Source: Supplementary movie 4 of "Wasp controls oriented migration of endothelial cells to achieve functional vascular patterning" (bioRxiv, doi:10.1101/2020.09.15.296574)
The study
The authors film the trunk vasculature of living, anaesthetised zebrafish embryos by spinning-disc confocal microscopy and track endothelial nuclei as a proxy for cell migration. In normal embryos, intersegmental vessels (ISVs) link the dorsal aorta or the posterior cardinal vein, ventrally, with the dorsal longitudinal anastomotic vessel; each ISV ends up arterial or venous. They also test the role of WASp, a protein that promotes actin nucleation.

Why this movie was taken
It shows an embryo injected with a morpholino against wasb (MO-wasb), for comparison with a control-morpholino embryo filmed separately. Transgenes are fli1ep:Lifeact-EGFP, which labels endothelial F-actin (black, inverted contrast), and fli1:NLS-mCherry, which labels endothelial nuclei (red). Single panel; dorsal appears to be up. The legend gives 26 h post-fertilisation, taken here as the start. Frame interval, end time and scale are not given, and no clock or scale bar is visible in the two frames checked. The "clideo.com" mark is only a video-tool watermark.

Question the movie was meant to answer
How do the trunk vessels and their endothelial cells develop over time when wasb is knocked down, in shape, F-actin and nuclear movement?

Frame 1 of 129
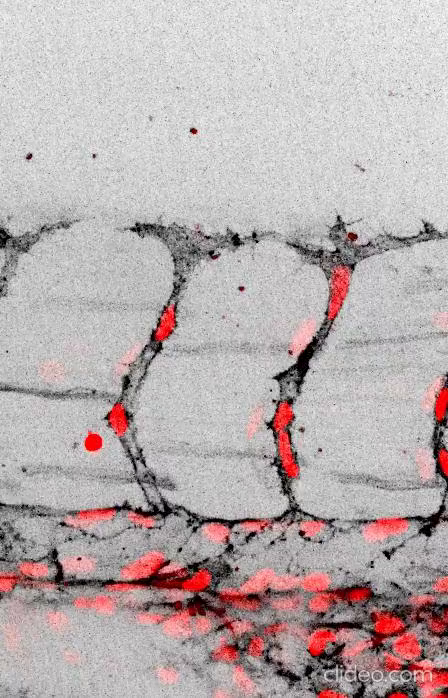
The endothelial cells here are building the first trunk circuit: intersegmental vessels (ISVs) have sprouted from the roof of the dorsal aorta, climbed between the somites, and are now joining their neighbours into the dorsal longitudinal anastomotic vessel (DLAV). The tip cells have spread into T shapes at the dorsal side and extend short, spiky, Lifeact-rich protrusions along the future DLAV. One gap between neighbouring ISVs still looks open, while another appears bridged, so anastomosis is under way but incomplete.

Each complete ISV in view holds only two or three labelled nuclei, spaced along a thin stalk. One stalk shows paired F-actin lines near the aorta, which could be cell borders flanking an early lumen, though a still frame cannot show whether it is open or carrying blood. Below, the crowded nuclei belong to the aorta and the posterior cardinal vein region.

In normal embryos, all these primary ISVs start out connected to the aorta; later, venous sprouts convert some into veins, and cells redistribute as vessels lumenise and flow begins. WASp promotes actin nucleation through Arp2/3, so wasb knockdown may impair protrusion, junction remodelling or migration. At this point, sprouting and filopodia-like protrusions are clearly present despite the morpholino; the test is whether nuclei move and vessels mature normally from here.

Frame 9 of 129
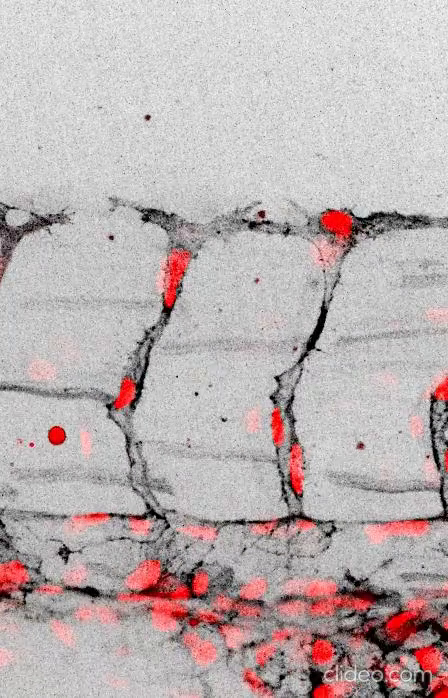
Endothelial cells in the upper ISVs are still moving dorsally while the vein below prepares its own sprout. In the middle ISV, the leading nucleus climbs steadily out of the stalk and rounds up at the junction with the DLAV. The upper nucleus of its neighbour rises too, and a fainter nucleus beside each vessel follows the same path; these could be extra cells of the ISV or cells of the opposite-side vessel, out of focus.

The two lower nuclei of the middle ISV instead stay put or slip slightly toward the aorta. The stalk between the separating groups has thinned to a dense F-actin cord, probably an elongated cell or junction under stretch. Paired Lifeact lines flank the lower nuclei, which may mark cell borders or an early lumen.

On the vein beneath the first complete ISV, a cell loses its nuclear envelope, fills with NLS-mCherry while extending an actin-rich process dorsally, and divides into two nuclei along the vein. Beside them, fine F-actin fans up toward the aortic roof, possibly the start of secondary sprouting.

At the DLAV, one bridge persists and the other gap is still being probed by filopodia. Early dorsal migration and division both proceed in this morphant; its speed needs the control for comparison.

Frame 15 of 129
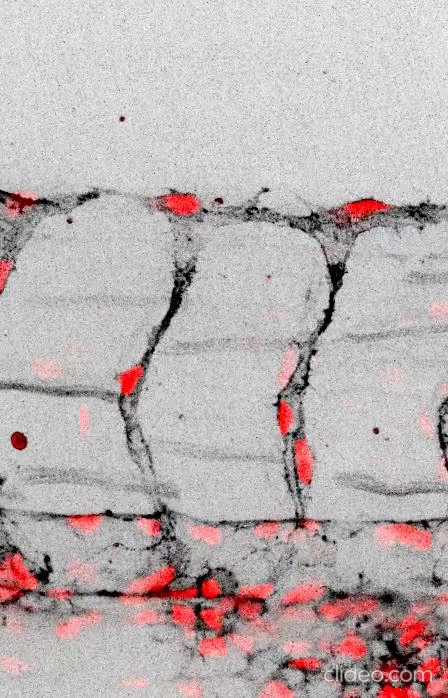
The endothelial cells have now closed the dorsal circuit across this stretch. Filopodia from adjacent ISVs meet across the gap that earlier stayed open, and a thin, then sturdier, Lifeact-rich bridge makes the DLAV continuous. The wasb morphant's cells can therefore still find one another and form contacts.

The upper nucleus of the ISV beside that gap leaves its stalk in a late, quick step and lies along the DLAV, while the nucleus already at the next junction flattens lengthwise. Both cells are probably becoming DLAV wall. The stalks behind them narrow to dense F-actin cords, with few or no nuclei in their upper halves.

The lower nuclei barely advance, but a faint nucleus beside them climbs above the pair, perhaps in the opposite-side ISV. Paired Lifeact lines persist below, though no open lumen is proven.

Beneath the first ISV's base, F-actin thickens toward the vein, possibly an early venous sprout; no connection is resolved.

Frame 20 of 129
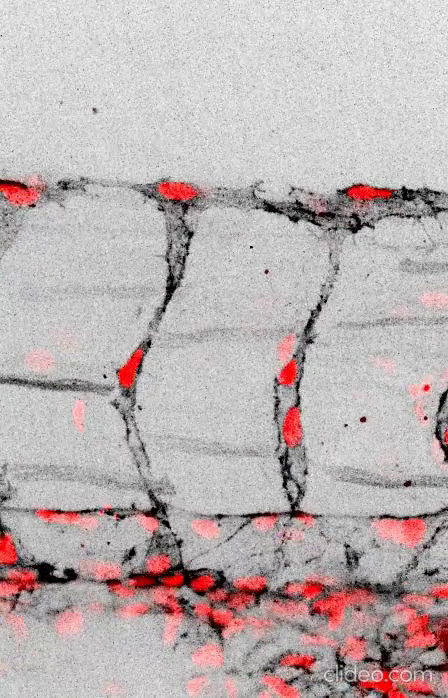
An endothelial cell at the vein, beneath the first ISV, divides. Its NLS-mCherry spills through the cell as the nuclear envelope breaks down, then gathers into two daughter nuclei. One daughter lies below the ISV base in an actin-rich wedge reaching up toward it, and the other lies along the vein. This strengthens the case for a venous sprout, which would gain a cell here, though no open connection is shown. Division therefore proceeds in this wasb morphant.

In the neighbouring ISV, the two lower nuclei, nearly stationary before, now climb more than tissue drift explains. They first close up, then separate as the upper one leads. Paired Lifeact lines widen below them, consistent with a lumen. The dense F-actin at the top of the stalk clears while the DLAV bridge thickens, probably as the former tip cell draws its trailing end dorsally. At the edge of view, another ISV nucleus joins the DLAV. The first ISV's nucleus mostly stays put and elongates.

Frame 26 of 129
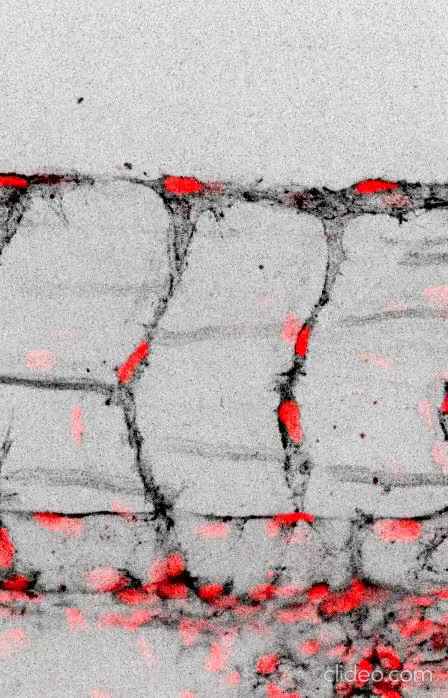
The second ISV's paired cells are separating. The upper nucleus stretches thin and climbs, while the lower one barely moves and F-actin thickens between them, probably at their junction or in the lower cell's leading end. The upper cell appears to be moving into the stalk left by the tip cell, so dorsal migration continues in this morphant.

Below them, the stalk narrows toward a thread at the aorta, and its paired Lifeact lines become uneven and partly close. This weakens my earlier reading of a widening lumen. An aortic-roof nucleus now lies bright and flat under that base; it could be a cell nearing the ISV, or one coming into focus.

Beyond this ISV, an actin-rich column rises from the vein almost to the aortic roof, with nuclei mounded at its foot, probably another venous sprout. Beneath the first ISV, the venous daughter stays in its wedge and does not climb. That ISV's nucleus lengthens with little advance.

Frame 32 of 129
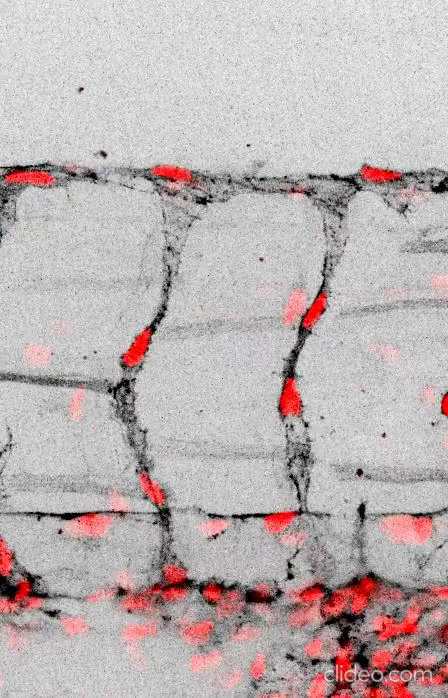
A venous endothelial cell has moved into the first ISV, strong evidence that the sprout beneath it has joined that vessel. A nucleus in the actin-rich wedge first draws out dorsally, then stretches into a long strip between vein and aortic roof as if squeezing through a narrow passage. It quickly clears the roof, shortens, and climbs more slowly up the lower stalk, while another nucleus stays behind at the vein. The climber may be the division daughter that had been waiting in the wedge. The wedge thins to an F-actin strand behind it, probably the vein–ISV link. Venous conversion may have begun, but neither flow nor loss of the aortic connection is shown.

In the second ISV, the upper cell keeps climbing and the lower rises only slightly, and paired Lifeact lines persist beneath them. The aortic-roof nucleus does not enter. Beyond it, the other venous sprout narrows to a spike just past the roof, with no nucleus following. This wasb morphant can therefore still drive rapid, directed venous migration.

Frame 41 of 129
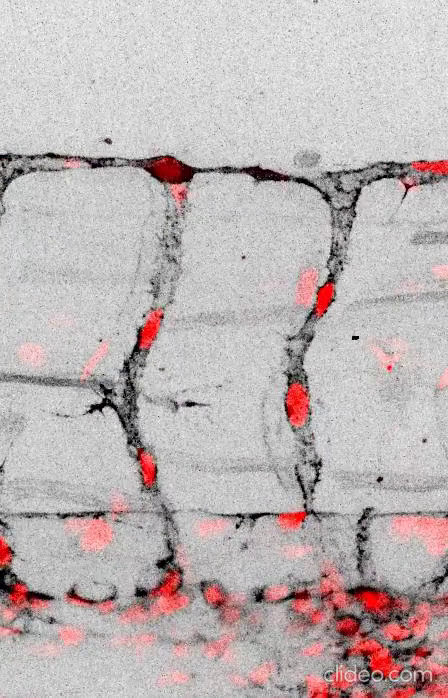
The vessels are turning from cell chains into tubes. The DLAV loses its spiky mesh and gains smooth, thin Lifeact borders, and the upper stalk of the first ISV broadens between paired lines, best seen partway through the interval. Lumens are probably opening from the dorsal side, though flow is not shown. DLAV cells also spread out: the nuclei on either side of the first junction slide away from it.

The DLAV cell remaining at that junction then rounds up, and its NLS-mCherry floods the cytoplasm along the vessel. Its nuclear envelope has broken down for mitosis, while the vessel remains continuous.

Migration in the stalks slows. The former venous cell creeps up, its F-actin strand still reaching the vein, and the second ISV's lower nucleus rounds up in a wider stalk. At the first ISV's bend, spiky protrusions sprout sideways, perhaps exploring along the myoseptum.

The other venous sprout throws branched filopodia past the aortic roof, then withdraws most of them without visibly joining the ISV. Actin-based probing therefore persists in this morphant.

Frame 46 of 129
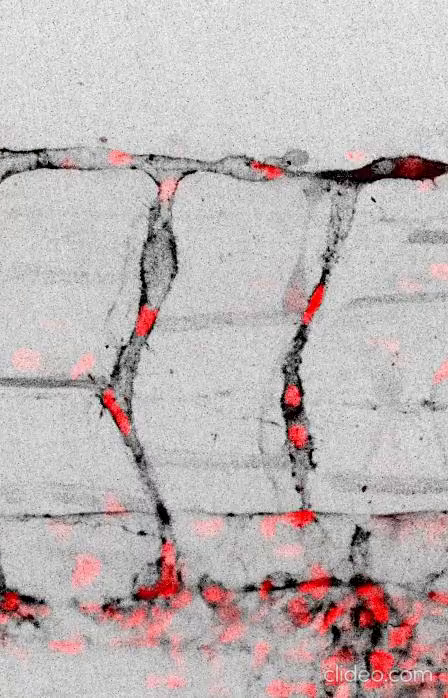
The endothelium is now adding cells by division while its tubes stay joined. The mitotic DLAV cell splits along the vessel, and its daughters slide apart on either side of the first junction. The second ISV's lower cell, whose rounding I noted earlier, then also enters mitosis: its NLS-mCherry spills down the stalk to the aorta, showing that this one cell reaches along much of the lower stalk. The stalk pinches thin as the cell rounds, then regains paired Lifeact lines around two daughter nuclei stacked along the vessel axis. A third cell, in the DLAV beside the second junction, has just begun the same cycle.

The first ISV's upper stalk swells into a spindle, probably a lumen inflating locally. The former venous cell climbs to the bend, where the side protrusions have shortened, and another venous nucleus stretches up behind it.

Under the second ISV, a venous nucleus briefly reaches up, then falls back, and the neighbouring sprout still probes without a clear connection. Proliferation and migration therefore both continue in this wasb morphant.

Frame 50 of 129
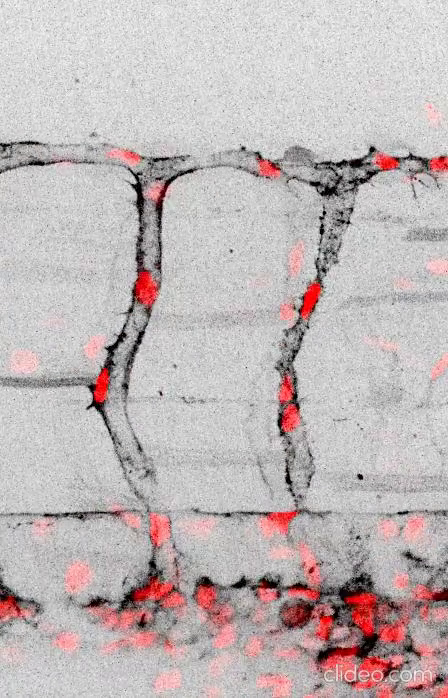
The first ISV is becoming an open tube along almost its whole length. Its lower stalk, a dense F-actin cord before, quickly gains paired Lifeact borders, narrows again in places, then settles into the same smooth calibre as the upper stalk, where the spindle has evened out. Such swelling and narrowing suggests a lumen under fluctuating pressure; in other zebrafish work, blood pressure drives this expansion, but flow is not visible here. The second venous cell jumps up from the vein and then waits just below the aortic roof, in a widening link. Ahead of it, the former venous cell rounds the bend and the nucleus above also climbs.

In the second ISV, the daughters draw closer together while the stalk below them balloons, yet stays pinched at the aorta, where the roof nucleus remains. A venous nucleus stretches up beneath but stops midway.

The DLAV cell completes division along the vessel, and the neighbouring venous sprout loses its distinct column. Lumen expansion, migration and division thus coexist in this morphant.

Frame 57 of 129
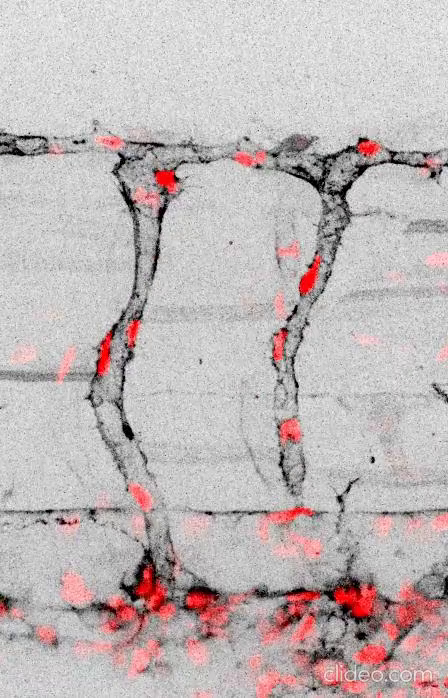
The first ISV gains another cell by division. Its upper-stalk cell loses its nuclear envelope, and NLS-mCherry fills it from near the DLAV junction to just above the bend. The vessel narrows sharply between two swellings, then reopens between paired Lifeact borders once mitosis ends, so any lumen there is probably squeezed only briefly. One daughter races to the DLAV junction and slows; the other settles opposite the former venous cell, which has climbed past the bend. Nuclei facing each other suggest that at least two cells share the tube wall there.

The second venous cell crosses the aortic roof into the ISV, then stalls just above it, while another nucleus crowds the actin-rich foot of the link. Venous cells thus keep entering this vessel.

In the second ISV, the daughters separate as the upper one climbs and the lower slips slightly toward the aorta. Its base still tapers to a thread. Nearby, the venous sprout again extends a branched filopodium beyond the roof, without a visible contact. Division and venous recruitment therefore continue in this morphant.

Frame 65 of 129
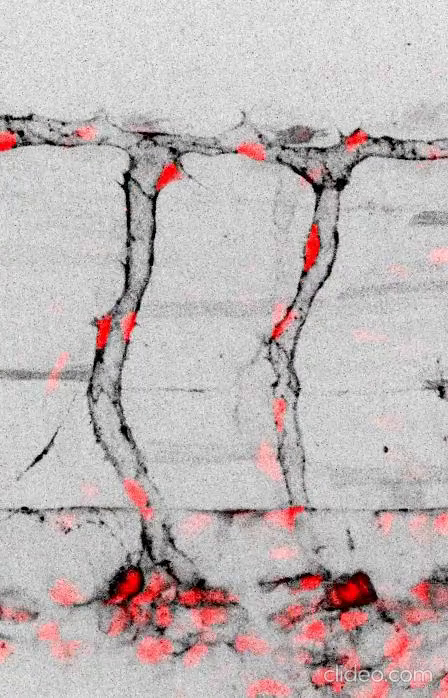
The second ISV is becoming a more continuous tube, now down to its aortic base. Its lower daughter first spans the stalk like a plug, then saddles across it and finally flattens against one wall while climbing, as if a lumen had opened past it. Below, the pinched thread widens into paired Lifeact borders meeting the aortic roof, where the roof nucleus draws into a wedge under the opening. This cell probably lines the ISV mouth, though flow is not shown. The two cells above also climb. F-actin stays tangled at the bend, so the lumen may be uneven there.

A faint nucleus appears at this base and then beside the stalk; it may belong to the opposite-side vessel, so I don't count it as venous entry.

The neighbouring sprout's filopodium retracts or breaks up, and a cell at its foot rounds up as NLS-mCherry fills it, entering mitosis. In the first ISV, the former venous cell creeps up and the second stays just above the roof, while the venous link keeps broad paired walls. Tube opening therefore proceeds in this morphant.

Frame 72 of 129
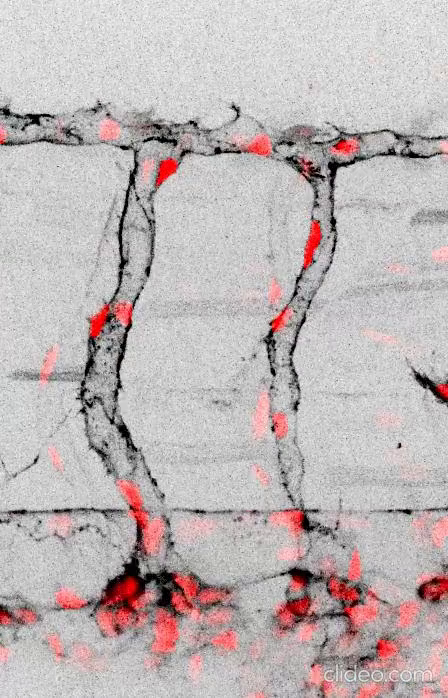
Venous recruitment continues at both ISVs. A third venous nucleus moves quickly into the first ISV's broad link, then slows just below the second venous cell. That cell stays at the aortic roof, its nucleus drawn out into the link, so the cells are queueing there rather than streaming upward.

Under the second ISV, the vein gains a cell: a nucleus spills its NLS-mCherry, the cell rounds beneath an actin-rich cap, and two daughters then stack toward the ISV. Fine, scattered protrusions from the neighbouring sprout consolidate into a dense, branched F-actin node against that ISV's base, and a venous nucleus stretches up behind. This is probably first contact, but no open connection is resolved, and roof-cell protrusions could contribute.

The tangle at this ISV's bend resolves into paired borders, suggesting a more even lumen, while its base tapers again. The faint nucleus beside it divides, its daughters separating along the adjacent, probably opposite-side, vessel. In this morphant, venous probing and division persist as nuclei higher in the stalks largely settle.

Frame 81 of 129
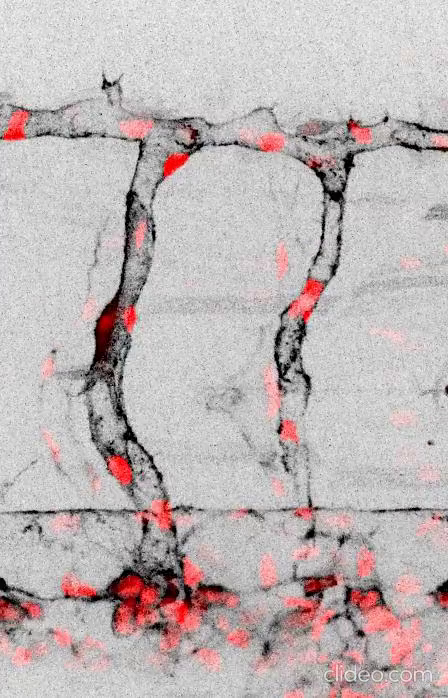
Some nuclei now reverse course. In the second ISV, the upper nucleus steadily descends to meet its slightly rising neighbour, while F-actin gathers at the DLAV neck. In the first ISV, a faint nucleus drops from the DLAV junction into the upper stalk. In other zebrafish work, cells in arterial ISVs polarise ventrally, against flow [PMC6737902], though another study saw no net migration there [PMC6294260]. Flow is not visible here, so local rearrangement is also possible.

At the first ISV's base, the venous queue advances: the second cell climbs clear of the aortic roof, the third reaches it, and another nucleus nears the foot of the link, which broadens. Above, the brighter of the two facing cells enters mitosis, its NLS-mCherry spilling along the wall.

Under the second ISV, the F-actin node extends into a curved column running from the ISV base to the crowded venous nuclei, the firmest contact so far. Meanwhile the aortic-roof nucleus blurs lengthwise as it loses its envelope, and two flat nuclei then lie along the roof, probably daughters. Actin piles up at the roof during this division, then the column thins to a strand without a venous nucleus entering, so the contact is probably transient. In normal embryos, venous sprouts can join an ISV and later detach [PMC6737902].

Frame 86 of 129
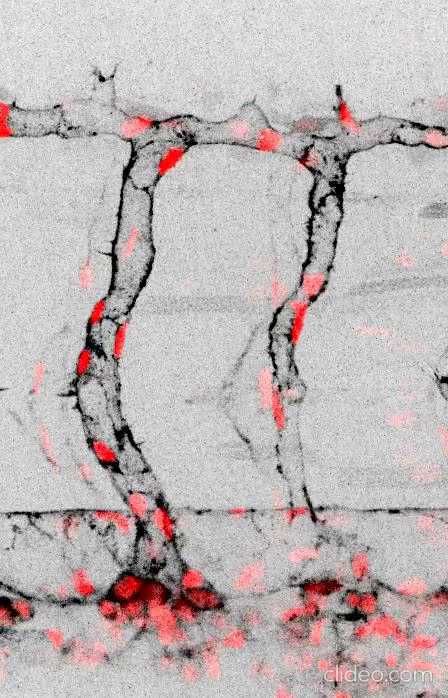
The first ISV gains cells from two divisions in quick succession. The mitotic cell at its bend splits first, and its daughters settle one above the other along the same wall. The second venous cell then enters mitosis: NLS-mCherry fills a long body reaching from near the bend to the aortic roof. Its upper daughter stays in the stalk, while the other drops quickly to the roof. Two nuclei now sit there, probably that daughter and the queued third venous cell. Local division is thus adding venous-derived cells while entry from below stalls. F-actin lines crossing the tube after division may be new daughter-cell junctions.

In the second ISV, actin crowded at the DLAV neck spreads into spiky paired walls as the upper stalk widens, probably around a larger lumen. The lower daughter climbs and flattens against the wall, while the pair at the bend separates slightly ventrally. These opposing movements, and the near-halt of the descending nucleus in the first ISV, weaken a uniform flow-driven explanation. Below, the strand toward the vein fades without visible venous entry.

Near the second junction, a DLAV nucleus stretches into a dorsal protrusion, so this morphant still probes outward.

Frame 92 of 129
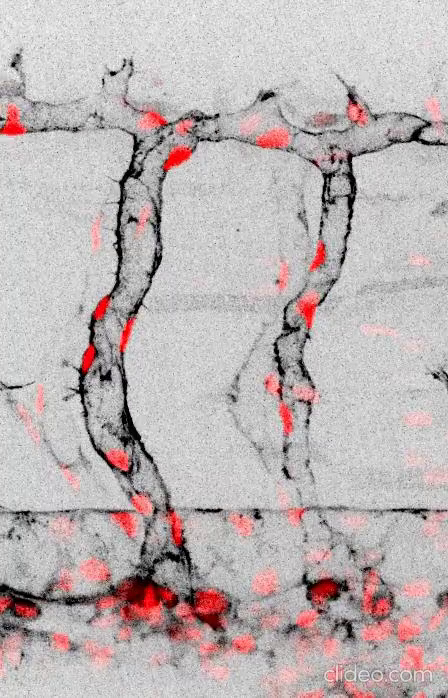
The second ISV's cells are rearranging within a formed tube rather than moving as one stream. Its upper nucleus climbs steadily past the bend, undoing much of its earlier descent, and the nucleus below follows and broadens as it reaches the bend, while the lowest slips slightly toward the aorta. Opposite movements in one stalk argue for local rearrangement, or at least against a lasting pull against flow. F-actin follows a similar handover: the dense patch at the DLAV neck resolves into thin walls with crossing lines, probably cell junctions, as actin thickens at the bend behind the climbing pair. The dark strand at the aortic base also fades, without showing whether the mouth is open.

In the first ISV, venous entry remains stalled. The two roof nuclei hold their places, one stretched slightly into the link, and the upper daughter edges down. F-actin at the link's foot reshapes repeatedly, ending as an arch over a paler space, perhaps a widening lumen or remodelled junction. Dorsal probing from the DLAV persists in this morphant.

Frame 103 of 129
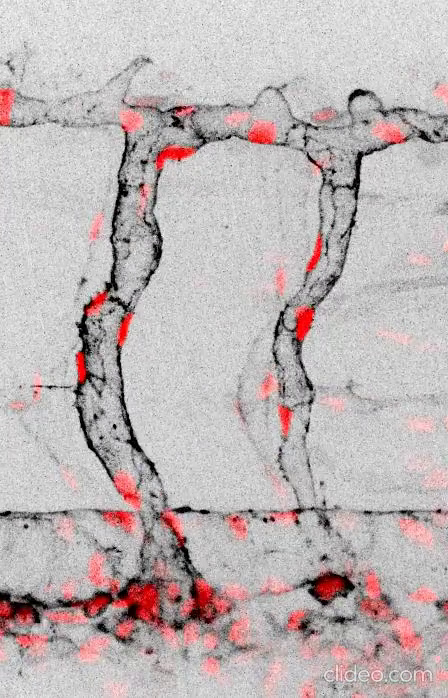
The second ISV's aortic end is settling into an open-looking tube: its base, previously fading, becomes smooth paired Lifeact borders meeting the roof, while the roof nucleus flattens alongside. With only a faint strand toward the vein and no venous nucleus entering, this vessel probably stays arterial. Its nuclei shift little.

Beside its bend, a faint nucleus stretches sideways with an actin-rich process, steps away quickly, then slows along the horizontal myoseptum. In other zebrafish work, lymphatic progenitors take this route, so it may be one, although its parent vessel is uncertain.

In the first ISV, venous cells shuffle without net entry. The upper daughter descends to the nearly stationary nucleus just above the roof, as the arch in the link gives way to broad walls. Higher up, a junction-like F-actin loop elongates, condenses into a patch and disappears, probably by junction remodelling.

At the DLAV, the nucleus that had stretched dorsally returns to the vessel, and its spike becomes a rounded loop. This morphant is remodelling tubes more than extending them.

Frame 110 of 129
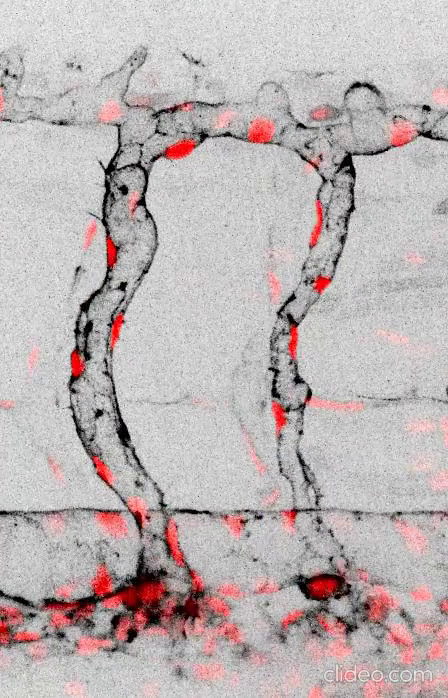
Division is again adding cells to the vessel walls, this time in both circuits. In the second ISV, the cell at the bend enters mitosis and its NLS-mCherry spills along one wall on both sides of the curve. Its two daughters then separate lengthwise, one climbing above the bend and the other settling below, while the Lifeact-lined tube stays continuous.

At the foot of the first ISV's venous link, a cell fills with NLS-mCherry, lengthens and divides: one small daughter lies just above the vein at the base of the link wall, and the other stays among the venous cells. The long nucleus above it, the third venous cell to arrive, keeps its place on that wall throughout. A second cell, on the opposite side of the foot, then darkens as its NLS-mCherry spreads. The link's base can therefore grow by local division as well as entry from below.

On the facing wall, the two crowded venous nuclei spread apart: the upper flattens and climbs, while the lower holds near the aortic roof. At the bend, another nucleus stretches, then climbs quickly into the upper stalk.

A second faint nucleus crosses behind the second ISV and lines up with the first along the myoseptum, consistent with possible lymphatic progenitors. Migration thus resumes selectively in this morphant.

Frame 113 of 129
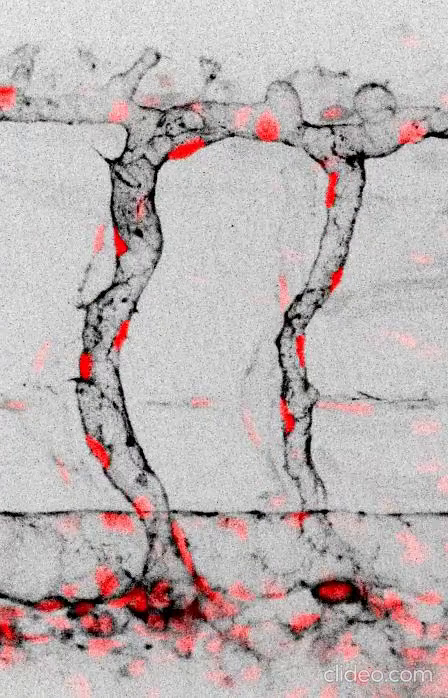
Endothelial cells are spacing out along tubes that stay continuous. In the second ISV, the uppermost nucleus climbs quickly to just below the DLAV and shortens, while the upper daughter of the recent division holds its gain along the opposite wall. Its sister stays below the bend, so the pair remains apart. In the first ISV, the upper of the venous nuclei near the base also climbs, while the one at the aortic roof holds its place. Movement is therefore selective, not a shared push by the whole vessel.

At the foot of the venous link, the second cell to fill with NLS-mCherry gives way to separate, closely set nuclei beside a paler funnel. This suggests that it has divided and that the mouth may be widening, though overlapping cells prevent certainty. The third venous cell draws its nucleus out into a long strip on the link wall, without climbing.

Crossing F-actin lines crowd the first ISV's DLAV neck, probably remodelling junctions. The myoseptal nuclei lie stretched beside the second ISV while a branched, actin-rich process lies farther along the myoseptum, so protrusion continues in this morphant.

